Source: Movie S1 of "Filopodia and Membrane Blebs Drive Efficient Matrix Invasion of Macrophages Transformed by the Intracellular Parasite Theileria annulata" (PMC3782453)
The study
The authors embed bovine macrophages, infected and transformed by the intracellular parasite Theileria annulata, in three-dimensional gels (collagen, matrigel or a synthetic polyethylene glycol matrix, QGel). They use live and fixed-cell microscopy to study cell motility, cell shape and the proteins associated with them.

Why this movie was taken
It is the collagen example in the basic comparison of cell behaviour in different matrices. It follows a cell of the infected line TaH12810 (from Holstein cattle) in a bovine collagen I gel; the caption says "24h", probably the time after embedding. No drug treatment is mentioned. It is a single grey-scale transmitted-light panel with no fluorescent marker; the exact contrast method is not stated for this movie. The printed clock runs from 0 to 45 min. The caption gives 4.5 s intervals, but this file holds about 269 distinct images, so the effective spacing is probably nearer 10 s. Scale bar 10 µm.

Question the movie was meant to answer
Does an infected macrophage change position in a collagen gel, and how do its shape and surface behave over time?

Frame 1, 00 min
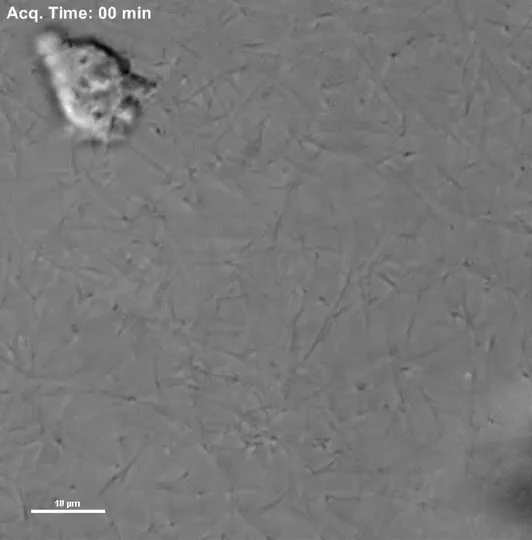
The system is a bovine macrophage living inside a mesh of collagen I fibrils while carrying Theileria annulata. From other work, the schizont lies free in the host cytoplasm, keeps NF-κB and other growth and survival signals switched on, and drives the host to divide and behave invasively, much like a leukocyte tumour. To move through such a gel, a cell can pull on fibrils through integrin adhesions, squeeze through pores by actomyosin contraction and blebbing, or digest a path with secreted proteases. With one still image, none of these can be assigned yet; the movie tests whether the cell relocates and what its surface does meanwhile.

At the start the macrophage is compact and irregular, roughly 15 µm long, and neither spherical nor stretched into a spindle. It bears a rounded knob at one corner, perhaps a bleb, and a short pointed process with lobed, uneven membrane on the opposite side. That asymmetry suggests an active cortex and possibly polarity, but not yet a direction. Its granular interior probably contains vesicles and organelles; the parasite cannot be identified without a marker. The surrounding fibrils run in many directions with no obvious alignment toward the cell, so strong, sustained traction on the matrix is not evident, and the cell has open gel ahead of it.

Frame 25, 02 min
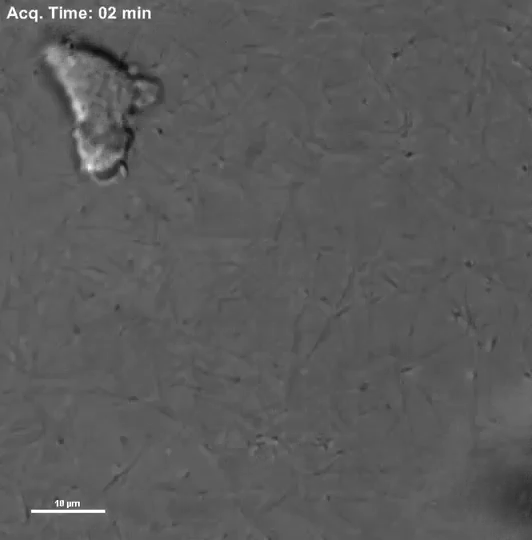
The macrophage has polarised and is probing the gel with two competing fronts, both opposite the knobbed corner. Within about a minute it pushes ragged, lobed membrane into the collagen below, largely withdraws it, then extends it again. Meanwhile a branched protrusion grows at the neighbouring corner and later shrinks to a small rounded lobe. By 2 min the lower front has become a broad, blunt lobe reaching roughly 5 µm beyond the original edge, and the cell has lengthened to about 20 µm.

The ragged, sheet-like edges suggest Arp2/3-driven actin polymerisation, whereas the smooth, rounded tip could be a pressure-driven bleb; without an actin marker, both remain possible. The lobe's thickness suggests that cytoplasm is flowing into it. The opposite end has tapered and moved only 1–2 µm, so this is mainly extension, not yet translocation. My possible "bleb" there now looks more like a persistent, tail-like rear. Nearby fibrils show no clear inward pull.

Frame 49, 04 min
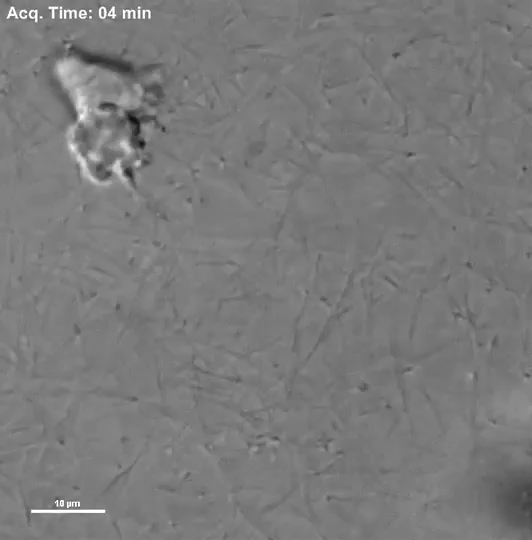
The macrophage keeps its front in the same part of the gel but rebuilds it continuously, while cell body feeds into it. The lower lobe swells from about 7 to 11 µm wide, leaving a waist behind it, yet its main edge gains almost no distance. Curved ridges sweep across the lobe, then side protrusions appear on one flank and the other and are withdrawn within about a minute. The neighbouring corner also spreads and shrinks back. These folded, ragged edges favour actin-driven ruffling over pure blebbing, although blebs may contribute to the rounder bumps.

The tapered rear advances about 2 µm toward the lobe, so the cell shortens slightly as its contents shift forward, probably through actomyosin contraction behind. The waist could mark a tight pore or a contractile ring; the images cannot separate these. By 4 min a pointed process reaches along what may be a fibril, but surrounding collagen shows no clear inward pull. Net movement remains small.

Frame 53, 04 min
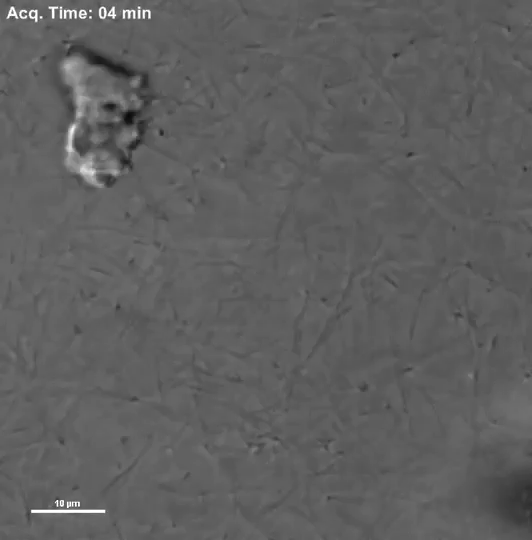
The macrophage is retracting its exploratory protrusions while keeping the same front. In well under a minute the pointed process at the leading lobe shortens into the cell margin, and the fibril-like strand ahead of it stays in place. It therefore probably held the collagen weakly or let go before loading it; an integrin-based grip too soft to move the fibril visibly cannot be excluded. The ragged membrane at the neighbouring corner also draws back by about 2 µm, leaving a small rounded knob.

As these withdraw, the lobe's edge fills out from several small points into one blunt cap, but gains less than 1 µm. Membrane and actin from the lost protrusions may be reused there, or cortical contraction may be pushing cytoplasm forward. The flank facing the neighbouring corner keeps remodelling, and the rear creeps forward by less than 1 µm. This is probing with fast turnover, still without clear translocation.

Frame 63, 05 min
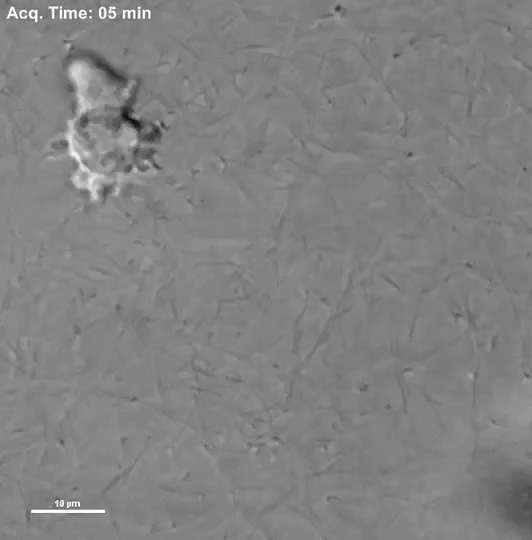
The macrophage has switched from smoothing its front to sending protrusions out all around it, while the rear follows slowly. Short processes first appear on the flank away from the neighbouring corner and partly shrink. A pointed process then lengthens by about 2 µm there in roughly 10 s and soon becomes a looped, branched outline. The opposite flank puts out lobes and fingers, and the tip goes from blunt to narrow and ragged, then spreads into several knobs about 2 µm farther into the gel.

That speed and the pointed, branching shapes fit actin polymerisation better than rounded blebs, though the knobs could be small blebs. The rear section is smoother and narrower, and its end advances by about 1 µm, so cell contents are probably being squeezed forward past the waist. Both ends have now shifted the same way: a first small step, though not yet sustained migration. The surrounding fibrils still show no clear pull.

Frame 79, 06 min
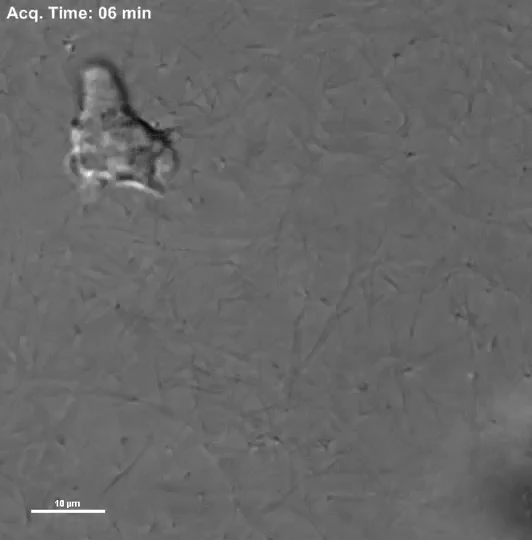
The macrophage is pulling its rear in while widening its front, rather than pushing farther into the gel. The side fingers and looped branches are withdrawn within seconds, and the leading lobe spreads sideways with a flattened edge. A straight-edged sheet drawn to a pointed corner forms, breaks up into ruffles and rounded knobs, then forms again. The pointed corner may be a brief integrin grip on collagen with membrane stretched from it, but nearby fibrils still show no clear pull.

By 6 min thin, rounded outlines bulge from both flanks of the lobe. They could be blebs or curled ruffles, so a mixed actin- and pressure-driven surface remains plausible.

The rear smooths into a blunt column, narrowing from about 8 to 6 µm as its end advances about 1 µm and the side shoulder disappears. Actomyosin contraction is probably moving its contents into the granular front, turning the waist into a simple step. Without forward gain, the cell shortens, so translocation remains small.

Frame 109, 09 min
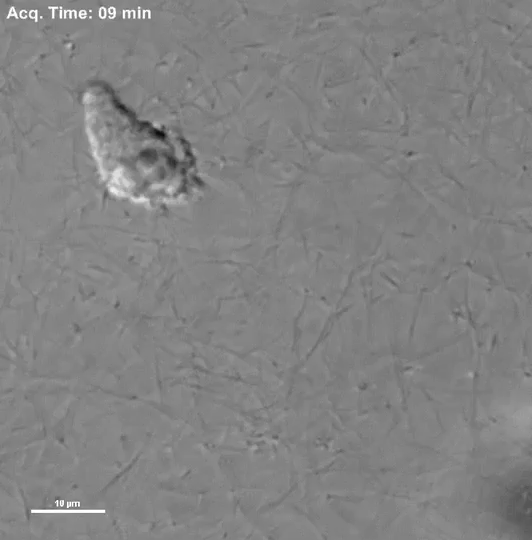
The macrophage is now beginning to move, and it is turning as it goes. Its rear advances about 3 µm, mostly early in the interval, while its front swings toward the neighbouring corner and gains about 4 µm on that side. The column and step merge into a cone, as expected if rear actomyosin contraction squeezes the contents into the front. The easy loss of the step argues against a rigid pore still holding the cell there.

The leading membrane stays exploratory. Near 8 min it pushes out a smooth, round protrusion about 5 µm wide that is fully grown within about 10 s and has collapsed about 25 s later. This is the best bleb candidate so far, although a cup-shaped ruffle could look similar. Side lobes and fingers follow, then short knobs crowd the broad front.

Rounded internal compartments, 2–3 µm across, become clearer; they may be vacuoles, perhaps from macropinocytosis, but cannot be identified unlabelled. Some fibrils a few micrometres ahead of the front are now drawn toward it by about 0.2–0.3 µm compared with 4–5 min. This is small, but it is the first sign that the cell grips and pulls the collagen.

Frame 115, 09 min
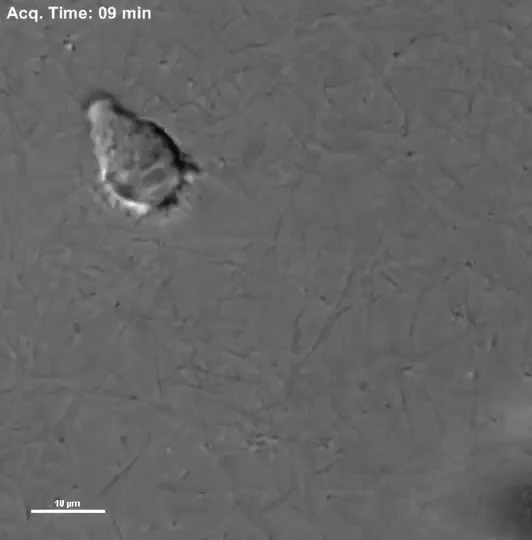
The macrophage is hauling its rear forward while testing its front with short-lived protrusions, so the small forward step continues. Within about half a minute the tapered rear advances about 1–1.5 µm and the leading margin gains about 1 µm. Rear actomyosin contraction is probably still feeding the front.

A ring-shaped protrusion about 3 µm wide swells from the leading edge and then folds back into it. Its rim and hollow centre suggest a closing ruffle or macropinocytic cup rather than a simple bleb, though no resulting vesicle can be traced. Meanwhile a pointed process about 3 µm long grows at the corner facing the neighbouring flank and outlasts the ring. It may hold collagen briefly, but the nearby fibrils hardly shift during this short interval, so it adds no measurable load to the slight pull already present.

The front ends as a rounded body fringed by fine, ragged membrane. Elongated compartments inside stand out more sharply, but a focus change probably contributes, along with the smoother-looking flank, so new vacuoles cannot be inferred.

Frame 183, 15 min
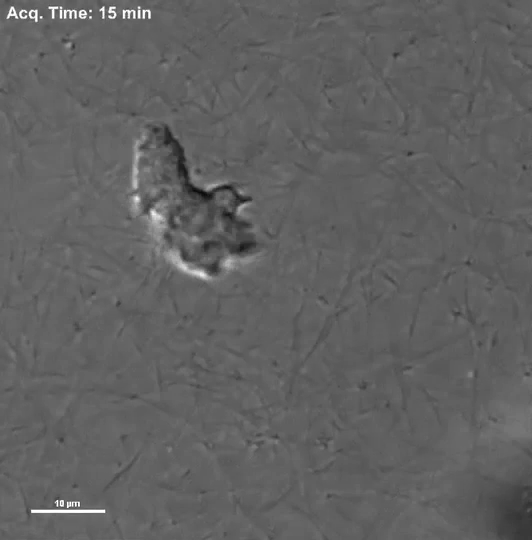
The macrophage has started to translocate: over 6 min its whole body shifts about 9–10 µm along the direction it had turned to, about half a body length. It gets there by trying the same route twice. Until 12 min the front mostly tests the gel, with short-lived sheets and pointed corners. By 13 min a lobe 6–7 µm long has formed beyond two shoulders, but before 14 min it collapses back to a stub and the cell becomes compact again, with a lesser bulge on the other side. A pointed sheet then grows from the same corner, fills out, and this time the body follows. In the last minute the rear, which had crept only about 4 µm, swings forward by another 4–5 µm, while the front spreads into a broad, many-lobed fan.

That sequence fits actin-driven extension, then rear release and actomyosin contraction that drives the cytoplasm forward. The shoulder of the second lobe lies where that of the first did, so both probably used the same opening or grip site in the gel.

The collagen is now clearly pulled, though only slightly: fibrils ahead of the front move a further 0.1–0.4 µm toward the cell, so translocation begins together with traction. No track of digested collagen is visible.

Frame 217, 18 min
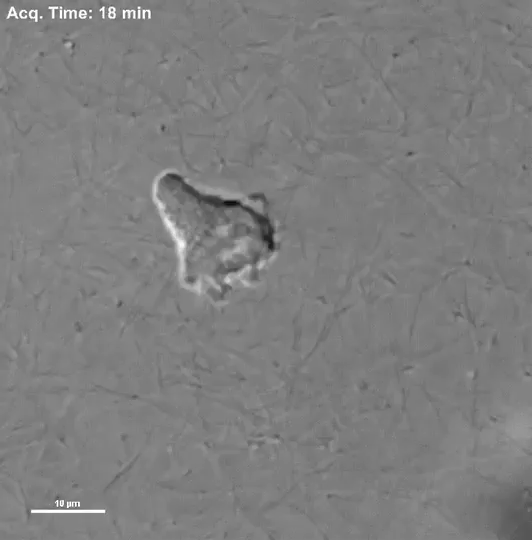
The macrophage completes its step by bringing up the rear, then tests a new direction and gives most of it back. The rear advances about 6 µm before 17 min and then nearly stalls. It narrows into a smooth, uropod-like tail, suggesting that actomyosin contraction is still driving cytoplasm forward. The front first becomes a ridged, rounded sheet, then stretches into two pointed corners with a nearly straight edge between them, probably membrane under tension between grips.

From one corner the cell extends a tapering, ragged pseudopod about 6 µm into the gel over roughly a minute and a half, then retracts most of it by 18 min. Its ruffled outline favours actin-driven growth over blebbing. Fibrils on both sides of the cell are now drawn inward, about 0.15 µm on average within 12 µm and up to about 0.6 µm. This pull stays nearly constant as the pseudopod withdraws, so the load is probably carried by other grips along the cell, not by that exploring arm.

The body still nets about 5 µm. The notch on the outer flank has smoothed away, which weakens my idea of a tight gap; a one-sided contact remains possible.

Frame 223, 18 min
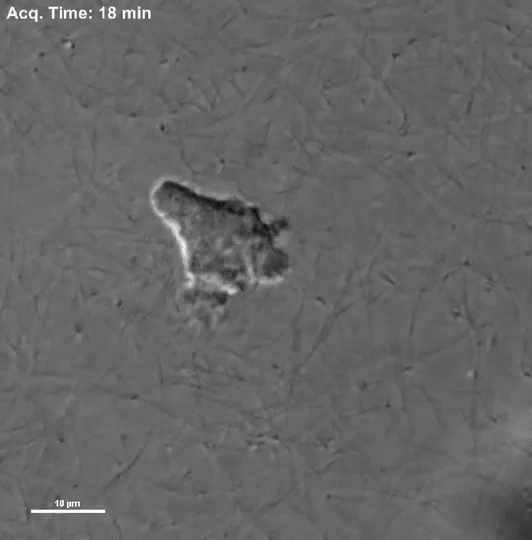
The macrophage has split its front again, pushing two competing protrusions into the gel while its body hardly moves. On the flank turned toward the neighbouring corner, a short pointed process appears first, then branches into fingers. Beside it, a rounded lobe about 3 µm across fills out, so that side gains roughly 2 µm. At the opposite front corner, thin, ragged membrane spreads about 3 µm beyond the thicker cell edge and keeps changing shape.

Pointed and branched growth within tens of seconds fits actin polymerisation. The rounder lobe could be cytoplasm pushed in behind those fingers, or a bleb. The ragged corner looks too thin to hold much cytoplasm, so it is probably a probing ruffle, partly out of focus.

The rear tip advances only about 1 µm and stays blunt, so contraction has not yet committed the cell to either front. The surrounding fibrils remain drawn in by a few tenths of a micrometre but shift no further, so the cell keeps its hold on the gel while the new protrusions add no measurable load.

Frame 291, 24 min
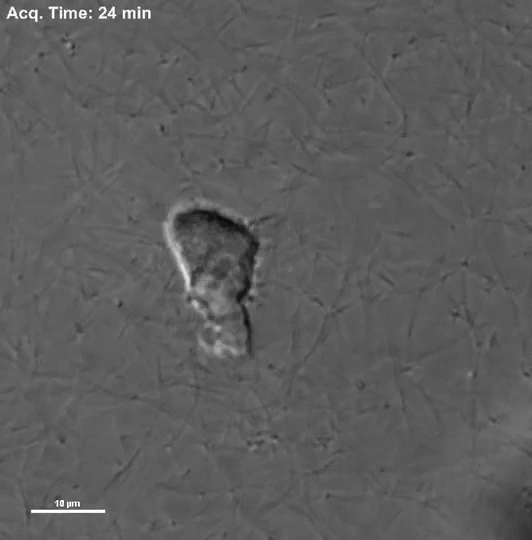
The macrophage lets go of one side of its split front: it withdraws the flank facing the neighbouring corner and pushes a lobe out on the other side, turning back toward its earlier heading. Until 23 min both sides compete, with the front spreading into a ridged fan, sprouting pointed fingers, partly withdrawing, then branching again. In the last minute the losing flank draws in by about 4–5 µm, leaving hair-like processes, the longest 4–5 µm. A knot of fibrils facing that flank has been pulled toward the cell, by about 0.4 µm at the start and 0.7 µm now, and it does not spring back as the flank withdraws. The hairs are therefore probably retraction fibres still holding collagen, although thin filopodia or fibrils exposed by retraction could look alike.

A lobe about 7 µm wide then extends beyond a waist, several micrometres past the earlier ragged edge. Actin probably explores first, with cytoplasm pushed in afterwards; the waist could be a gel constriction or a contractile ring.

The rear advances only 4–5 µm, in small steps, and rounds into a broad body, so the uropod-like tail was transient. The body has turned more than travelled, while fibrils around it are drawn in by about 0.2 µm on average within 12 µm: the cell pulls on the gel from several sides even while nearly stationary.

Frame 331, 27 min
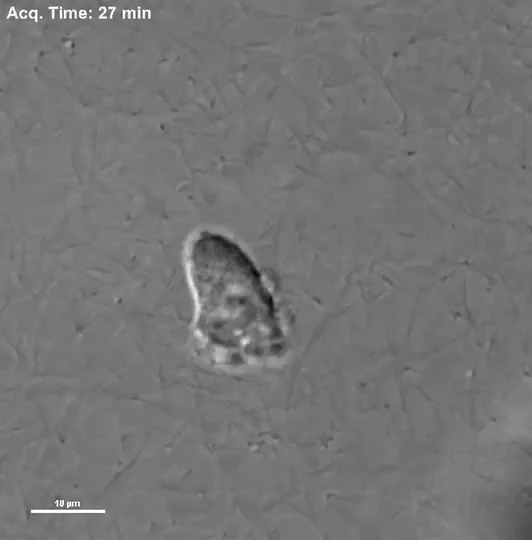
The macrophage moves its front again: it withdraws the waisted lobe and turns back toward the flank facing the neighbouring corner. By 25 min the lobe is shorter and its waist gone, while that flank reaches about 3 µm outward in hooked, pointed processes where the hair-like ones stood. A contractile ring or loose fit therefore explains the waist better than a rigid gap. The hairs later disappear too, favouring filopodia or retraction fibres over fibrils.

The hooks soon retract, and protrusion shifts along the flank to the front corner, suggesting that actin assembly is being relocated. Ragged points and rounded knobs then alternate across a widening front. At 27 min smooth, pale bulges 2–3 µm wide line the flank, perhaps blebs, though focus has changed.

The rear advances about 3–4 µm, mostly after 25 min, and tapers again, as actomyosin contraction would produce. The pull on the gel shifts with the turn: the fibril knot beside the neighbouring flank reaches nearly 1 µm of inward displacement, while fibrils on the opposite side relax by 0.1–0.2 µm. The cell is probably holding on at its coming front and letting go behind.

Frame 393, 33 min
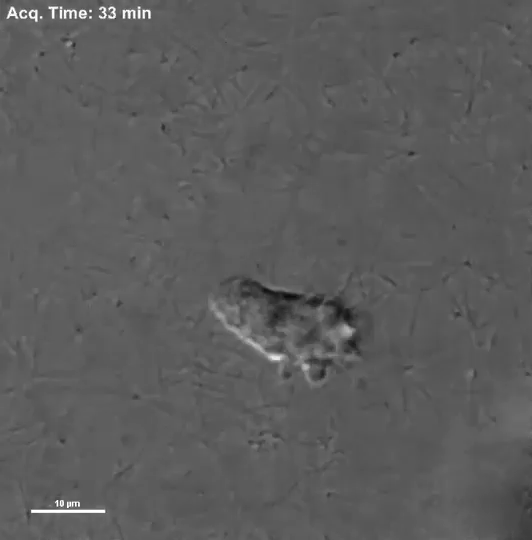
The macrophage completes its turn: the flank facing the neighbouring corner becomes the front, and this time the body follows. By 28 min the pale flank bulges are gone. A minute later a knob on a narrow neck, with fine pointed tips, reaches about 5 µm from that flank while the old front is still ragged. By 30 min the new site has broadened and the old front has drawn in, leaving a small pointed remnant at its far corner. A wide lobe fills the new site by 31 min, probably as cytoplasm follows actin-driven extension, while the old front smooths into a side.

The new front then shrinks to a small ragged lobe at 32 min and spreads again, now with rounded knobs 2–3 µm wide beneath it that could be blebs. The rear advances about 7 µm, fastest in the last minute, consistent with actomyosin contraction. The body shifts roughly 8 µm and its axis swings by about 40°, so repeated side-to-side probing can end in real steering.

The collagen strain travels with the cell. Fibrils flanking the new front are drawn in from about 0.2 to 0.5 µm, whereas fibrils beside the old position, still pulled by up to 0.8 µm near 30 min, relax to about 0.3 µm as the rear comes up. The cell therefore probably moves by gripping at the new front and releasing behind.

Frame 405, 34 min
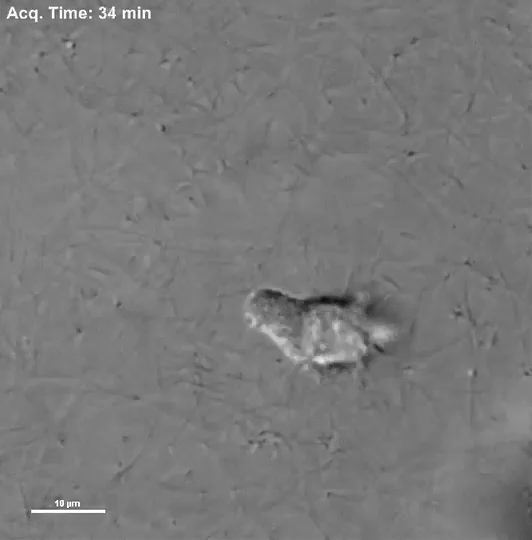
The macrophage holds its new heading and travels as a unit: over roughly a minute the rear advances about 5 µm and the leading tip about 4–5 µm, so length changes little. This is the best-coordinated step so far, unlike the earlier extend-then-release steps. After a brief delay the rear comes forward steadily, becoming a smooth, narrower, rounded tail behind a shallow waist, while the granular front stays wide. Actomyosin contraction is probably pushing cytoplasm into the front as fast as it extends.

The two knobs beneath the front disappear within about 20 s, and a ragged, rounded lobe briefly forms nearer the leading edge. Such quick turnover fits small blebs, though ruffles remain possible. The front then becomes a wedge and finally a narrow, blurred protrusion, probably reaching out of the focal plane, so its gain is uncertain. A ring-like compartment about 3 µm wide appears transiently in the front; it could be a vacuole or a focus effect.

Fibrils near the cell are still drawn inward, but some behind and beside the advancing rear recoil by 0.2–0.5 µm. The smooth tail is therefore probably letting go of collagen as it comes forward.

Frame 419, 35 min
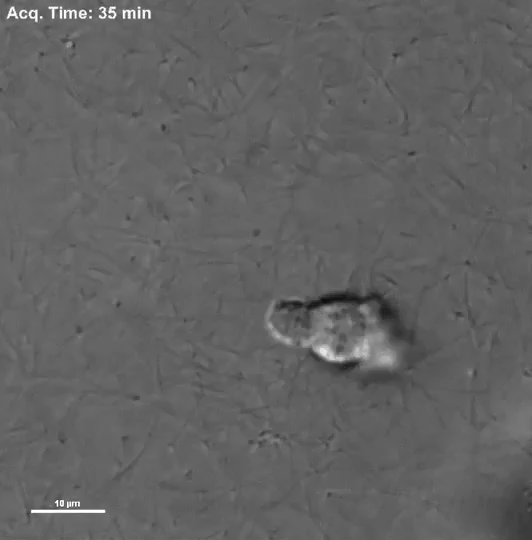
The macrophage is slowing after its coordinated step and re-aiming its front while the rear catches up. In the first half of this roughly one-minute interval the rear advances about 2 µm, stalls, then gains just under 1 µm at the end. The tip gains little along the axis, so the cell shortens, probably through continuing actomyosin contraction behind.

Ragged membrane and a rounded knob sprout from the flank beneath the front and mostly withdraw within tens of seconds, leaving short points; ruffling with a possible small bleb fits. The front's blurred protrusion gives way to a broad, blunt edge, then a new lobe extends from the corner beside that flank, swinging back toward the old heading. It lies out of focus, so its true reach is unknown.

The rear becomes a rounded lobe behind a sharper waist. The upper notch stays nearly fixed in the gel as the rear approaches, suggesting one-sided contact with collagen, although cortical contraction could also shape it. Fibrils behind and beside the cell move back outward, by about 0.1 µm on average and up to 0.5 µm, so the grip on this layer of collagen is being released. The front may be taking hold at another depth, where fibrils cannot be followed.

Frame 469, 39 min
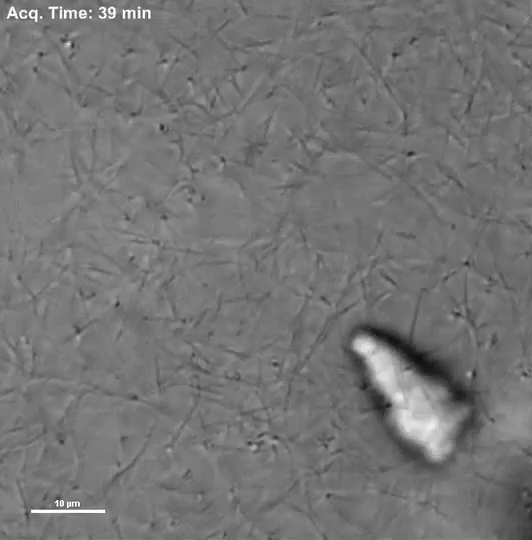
The macrophage makes its largest move so far and steers as it goes: over about 4 min the body travels roughly 13 µm and its axis swings by about 40° back toward the old heading.

The new lobe first becomes a finger about 3 µm wide and 6–7 µm long, then widens and roughens, with a separate side lobe that is soon gone. This fits actin-driven probing followed by cytoplasm entering the winning site. The rear lobe advances about 5 µm by 36 min, then slows, and the waist and notch merge into a smooth taper, which suits a deformable cortex or passing contact better than a lasting trap.

Around 38 min the compact cell surges, its front gaining about 7 µm in under a minute, probably as rear actomyosin contraction drives its contents forward. The rear follows, and the front splits into two blunt corners. Interior detail is lost, probably because the cell has moved in depth, so the true distance may be larger.

Fibrils that had been pulled inward now lie close to their original positions, most to within about 0.1 µm, and no lasting track marks the path. The gel was therefore stretched largely elastically rather than visibly torn or digested. With the cell out of this focal layer, traction at its new depth cannot be judged.

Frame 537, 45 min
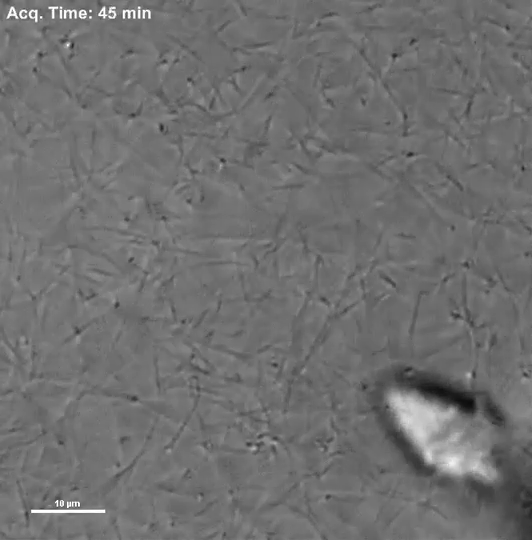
The macrophage keeps migrating but more slowly, and again steers by letting rival fronts compete. Its leading end first folds into a ridged, spread sheet reaching about 5 µm ahead, then draws back into rounded knobs by 41 min. At 42 min a curved arm extends about 6 µm from the other front corner. Within a minute its tip has withdrawn while its base fills out, as if cytoplasm had entered a short-lived actin protrusion. A narrow, ragged process at the lower corner at 44 min also shortens.

The rear advances about 4 µm by 41 min, nearly stalls while the arm forms, then gains another 5 µm, probably through renewed actomyosin contraction. The cell ends as a broad wedge, its body displaced about 7–8 µm and its axis turned roughly 15–20°.

The in-focus fibrils beside and behind the cell now stay in place, which says little about grip because the cell lies at another depth. Over 45 min the cell clearly relocates. The inward pull and recoil of the collagen it passed show that it held the gel at least part of the way; integrins are the likely link but are not labelled. Local proteolysis is not excluded, although no track is evident.

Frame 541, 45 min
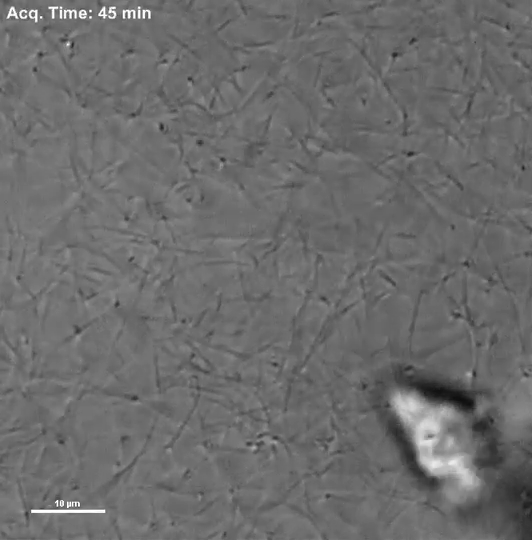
The macrophage tests one heading, drops it and tries another within tens of seconds, while its body stays almost in place. A ragged arm first reaches roughly 4–5 µm from one side of the broad front. It is then withdrawn, and a blunt process pushes out from the opposite corner and ends in a paler, rounded tip. The arm's irregular outline fits fast actin assembly and disassembly, with membrane or actin possibly reused at the new site; the pale tip could be a small bleb or a ruffle out of focus.

The rear advances less than 1 µm, so contraction has not yet committed the cell to the new front. Ring-like internal structures 2–3 µm across become clearer as the front narrows; they may be vacuoles, but a change in cell depth could equally reveal them. The sharp fibrils beside the cell stay still as the arm retracts, but the cell is no longer at their depth, so this does not tell whether the arm gripped collagen. The cell ends the movie still steering.

